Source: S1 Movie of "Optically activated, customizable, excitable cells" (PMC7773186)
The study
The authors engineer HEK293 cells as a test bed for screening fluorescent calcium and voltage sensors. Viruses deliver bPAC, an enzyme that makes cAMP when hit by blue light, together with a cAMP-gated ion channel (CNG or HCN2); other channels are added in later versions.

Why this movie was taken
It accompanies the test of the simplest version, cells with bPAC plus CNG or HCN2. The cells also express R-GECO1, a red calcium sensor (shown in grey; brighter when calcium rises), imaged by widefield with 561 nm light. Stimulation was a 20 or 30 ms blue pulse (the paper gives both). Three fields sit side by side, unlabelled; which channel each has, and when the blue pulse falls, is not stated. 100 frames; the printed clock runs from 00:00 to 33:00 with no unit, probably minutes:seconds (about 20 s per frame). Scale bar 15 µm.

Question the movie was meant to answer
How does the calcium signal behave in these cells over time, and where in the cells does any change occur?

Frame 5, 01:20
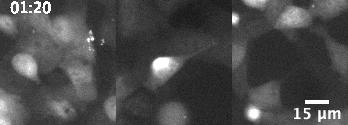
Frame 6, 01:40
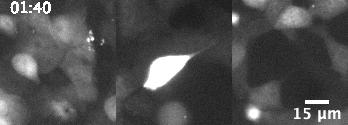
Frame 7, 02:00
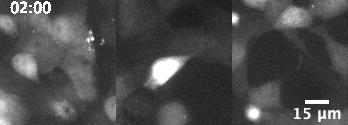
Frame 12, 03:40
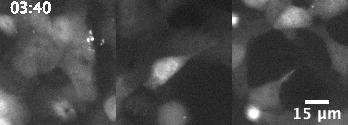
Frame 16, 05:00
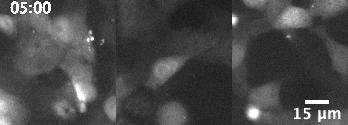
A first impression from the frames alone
Surges may alternate between a nucleus-like region and an adjacent organelle-rich region. Seen: at 01:20 and 32:40 a sharply bounded, nucleus-sized area away from the long process saturates. At 10:00, 22:40 and 30:00 the rise is strongest on the side near the process. In several quiet frames (for example 16:00 and 18:40) a faint rounded outline lies in the centre or on the side away from the process. The side near the process looks mottled with small dim spots when moderately bright (13:00, 14:00, 21:40). Inference: the first type may be dominated by the nucleus and the second by perinuclear cytoplasm containing organelles. This is more specific than two arbitrary start sites. A nuclear rise ahead of, or separate from, the cytoplasmic rise would be unusual for a signal expected to come from plasma-membrane channels. Saturation and widefield blur leave it unproven.

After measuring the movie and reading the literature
Calcium surges begin in changing cell regions
In one engineered human kidney cell, 11 calcium rises were strongest in several different parts of the cell, but of the two surges read as the nucleus lighting up, one plainly is not the nucleus and the other cannot be decided.

The decisive tests, nuclear and ER markers with fast confocal imaging, cannot be run on this movie. What can be asked is whether the bright patches lie over the probable nucleus, and whether two kinds of surge alternate.

The spindle-shaped cell had 11 rises in 33 minutes. The first reader correctly saw that they differ. At 01:20 and 32:40 a bounded patch away from the process saturates. At 10:00, 22:40 and 30:00 the strongest rise is near the process, outside the probable nucleus in 3 of 3. Averaging 29 quiet, drift-corrected frames gives a shallow rounded outline, a plausible nucleus about 10 um wide, and a stable small loop near the process. Both identities are inferred.

Of the two supposedly nuclear surges, one fails. At 01:20 only 46% of the saturated area is in the nucleus and covers 31% of it; the patch is centred about 4 um away, towards the upper-left edge. At 32:40 the overlap is large (half-maximum Dice 0.71) but ranges from 0.44 to 0.92 with reasonable changes to the outline. At 33:00 one measure puts 16% of the brightest pixels in the nucleus and another 56%. That surge is undecided.

There is no two-way alternation. The strongest rise moves between upper left, process side, centre and tail, with one diffuse event. I first took most starts to be at the cell edge. A direct count rejects that: 3 of 11 peaks lie within 3 pixels of the edge, a zone holding 43% of the cell. Part of the edge signal in ratio maps comes from dim baseline and clipping.

The simplest account is local signalling from changing places, spreading in the larger surges and caught every 20 seconds. The cause is untested. Two of eight displayed events in faster S5 looked local at onset, but compression blocks weaken this.

The paper already reports subcellular flashes in these cells, source unknown; Fig 2 does not show this cell or changing sites. S1 Fig gives only whole-cell traces from a different no-bPAC version. HEK293 cells are known to have about 65 release sites and cell-wide waves, so this is a one-cell case of a known kind.

In 2 of 11 episodes, weak rises at 13:00 and 25:20 are centred over the nucleus. They were chosen after looking, and a missed surge or cytoplasm above the nucleus would look the same.

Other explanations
1. Reader's reading, nucleus-dominated first type: about 10%. For: f99 half-maximum Dice 0.71 and 85% of the nucleus covered; at f100 56% of top difference pixels are in the nucleus. Against: f5, Dice 0.42 and 6.6 px off; f5 and f99 patches match each other (0.66) better than f5 matches the nucleus. Its second half, process-side rises outside the nucleus, fits 3 of 3 in position; 'organelle-rich' is untested.
2. One wave from a single origin sampled at different phases: about 10%. For: 20-s sampling, growth f31-33. Against: f5 spares the process side (1.08), f58-61 affects the tail alone. Weak events could still be decays.
3. An overlapping cell, bleb or flap: about 10%. For: sharp boundary; confinement for 20-80 s at f99-100 and f58-61. Against: no separate outline at upper left in the quiet mean. Widefield cannot exclude it.
4. Artefact: about 2%. Against: unsaturated f40, f58, f77, f91 and f96 differ in site; drift about 1 px was corrected; no exact duplicate frames.

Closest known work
Nearest: PMC5702060 (opened, passages). HEK293 cells have about 65 immobile puff sites and signals usually become a cell-wide wave within seconds. Same: cell type, many possible start places. Differs: carbachol or caged IP3, TIRF, brief puffs, no bPAC. Left as new: only a one-cell example of changing surge position in bPAC cells.
PMC8302619 (opened, passages): IP3 receptors near the plasma membrane are licensed for puffs in HeLa; relevant to the edge events only, which are 3 of 11 here.
PMC5276804 (opened, passages): in HEK293, PTH/cAMP potentiates IP3-evoked release, but PTH alone had no effect, which speaks against cAMP alone as sufficient trigger.
PMC1950097 (opened, passages): calcium crosses the nuclear envelope without measurable delay in hippocampal neurons; it notes contrary reports elsewhere.
PMC4957432 (abstract only): a model allows autonomous perinuclear oscillations.
PMC7773186 (source, opened): reports the subcellular flashes.

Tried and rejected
Nucleus overlay: fails at f5, ambiguous at f99. Strict alternation: rejected. My own general edge-start claim: rejected by a check (3 of 11 episodes against 43% of area); ratio peaks at the upper-left corner are partly a low-baseline and clipping effect. Slow nuclear decay as a rule: not consistent (z 0.5-0.9 at f13-14, -2.0 at f35, 1.3 at f70). Nucleus/ring values in f6-f11 unusable (clipped). Automatic site search in S2-S4 contaminated by neighbouring cells, not used. Single-frame registration jumped 2 px during surges, so only median-filtered drift was applied.

